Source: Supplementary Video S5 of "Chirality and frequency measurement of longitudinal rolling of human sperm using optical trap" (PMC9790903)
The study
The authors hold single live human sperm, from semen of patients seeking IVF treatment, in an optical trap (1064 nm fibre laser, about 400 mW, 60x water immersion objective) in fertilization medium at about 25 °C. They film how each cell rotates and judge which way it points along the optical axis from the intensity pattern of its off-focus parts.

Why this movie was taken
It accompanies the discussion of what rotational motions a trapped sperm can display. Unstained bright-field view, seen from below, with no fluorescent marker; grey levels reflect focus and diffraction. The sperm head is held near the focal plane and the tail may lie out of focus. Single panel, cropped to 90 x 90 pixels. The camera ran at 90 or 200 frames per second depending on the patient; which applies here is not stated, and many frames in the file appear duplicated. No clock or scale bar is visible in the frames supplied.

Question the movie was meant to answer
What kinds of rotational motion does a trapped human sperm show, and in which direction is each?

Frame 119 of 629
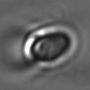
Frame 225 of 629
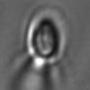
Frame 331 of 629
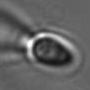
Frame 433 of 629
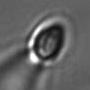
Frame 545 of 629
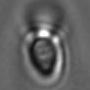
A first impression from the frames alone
The fast circling may be an elliptical flagellar-beat wobble carried on a much slower counterclockwise roll. Seen and measured in earlier notes: the tail base circles clockwise at about 0.19-0.20 turns per distinct exposure, a weaker counterclockwise component runs at about 0.24, and head tilt repeats at about 0.43-0.44, their sum. Inference: an elliptical conical beat at frequency b in a body rolling counterclockwise at r gives components at b-r (clockwise) and b+r (counterclockwise), with tilt at 2b. This yields b about 0.22 and r about 0.02 per exposure, so only some 6-7 slow rolls in the movie. At 90 frames per second with one exposure per two file frames, that is a beat near 20 Hz and a roll near 2 Hz. The conspicuous clockwise circling would then be the head's reaction to each beat, and true longitudinal roll would be slow and opposite in this view. The small rise in circling rate (0.185 to 0.20) could then reflect slower roll rather than a faster beat. The identity of sum frequencies is purely kinematic and does not prove the cause; aliasing remains possible.

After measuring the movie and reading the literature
Trapped sperm rolls fast while its axis counter-circles
In one laser-held human sperm, the flat head turned quickly one way while its tail end circled the other way, so the proposed very slow roll does not fit this cell.

Two tests could not be run. Every second frame of this file was unavailable, so the direction of the head's turn cannot be checked at full rate, and the tail beat was not imaged. All claims below concern one cell.

A sperm pinned by its head can roll about its own length, turning the flat face of the head, or its long axis can sweep out a cone. The first reader saw the tail base circle clockwise with a weaker counterclockwise part, and proposed both are halves of an elliptical beat carried by a very slow roll.

The numbers are right: lines at -0.193 and +0.240 turns per kept frame, with tilt repeating at 0.432, their sum, in 8 of 8 windows. But any two opposed lines can be split into a mean and a half-difference. The deciding quantity is the head face.

The face turns at +0.240. Its coherence with that component is 0.75, with the proposed slow roll 0.21, with the clockwise circling 0.02; chance reaches about 0.16. De-rotating at +0.24 leaves a crisp ellipse, at the slow rate a disc. A simulated flat head gives the observed order of lines only with a fast face. The small slow-roll coherence is above chance; the simulation gives such a line as a cross-term of the two tilts.

The apparent duplicate frames come from thinning; in Videos 1 and 2 one file frame is one 5 ms camera frame. At an assumed 90 frames per second this cell rolls at 10.8 Hz and precesses at 8.7 Hz the other way. That roll is somewhat above the paper's averages.

In both other rolling cells the face also turns at the fast roll rate (2 of 2), and the stuck cell shows no such turn. The opposed circling does not clearly repeat: marginal in Video 1, absent in Video 2. So nothing here says that rolling sperm in general precess backwards.

The authors already describe this movie as right-handed rolling with left-handed precession, along a rose curve; Figs 1 and 2 show orientation and roll but not these frequencies. What is left is small: two rates, their sum, and a rise in precession of 0.024 per kept frame while the counterclockwise line hardly changes. If the sum is the flagellar beat, the beat sped up rather than the roll slowing. That is untested; filming the whole tail at 500 frames per second or more would test it.

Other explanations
1. Elliptical beat b=0.216 on slow roll r=0.024 (the finding): about 4%. For: any two opposed lines can be written b-r and b+r; a 0.047 line exists and slow-roll coherence is slightly above chance (0.207 against 0.165). Against: a slow face predicts 0.047 dominant (0.54-0.58) and 0.48 near zero (at most 0.009); observed is the reverse.
2. Outline follows tilt, not face: about 2%. Predicts -0.385 above +0.48; observed 0.023 against 0.209, and the line persists in the least-tilted third.
3. Face turns with the clockwise circling: about 1%. Coherence 0.015 and 0.004, below chance.
4. Alias from dropped frames: about 5%. A clockwise face at -0.26 is still fast; higher aliases mean rolls above 30 Hz at 90 fps. Cannot be tested on the thinned file.

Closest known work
Nearest: PMC9790903 (opened, source): same movie, same reading of roll plus opposite precession. Left over: the two rates, their sum and the drift, in one cell.
PMC11809349 (passages opened): simulated sperm with spinning-top motion and head precession driven by a helical beat; no trap.
PMC10729817 (passages opened): human sperm heads rotate in a conserved direction; free-swimming, 3D.
PMC3926395 (passages opened): trapped human sperm turn in either direction, rotation rate treated as beat frequency; roll and precession not separated in the passages read.
PMC10400645 (passages opened): automatic head-angle tracking of trapped sperm, 163 fps; no precession passage found by those words.
Chow 2017 and Schiffer 2020 were not found or opened; known only from the source's citations.

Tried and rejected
Slow roll: rejected by head-face spectrum, coherence, de-rotation and simulation. 'One exposure per two file frames': rejected as a thinning effect. Matching Video 5 to Fig 2E to fix its frame rate: failed. My first claim of a repeat in Video 1: reduced to marginal after the shuffle test; none in Video 2. Drift of the face rate by chirp fit: too loose; in 63-frame windows the face gave 0.227 to 0.245 and the counterclockwise line 0.229 to 0.246, scattering separately, so 'roll steady' rests on the chirp fit of the tail-base and centroid lines. Bright-spot moment in Video 2 gave twice the roll rate; centroid used instead.

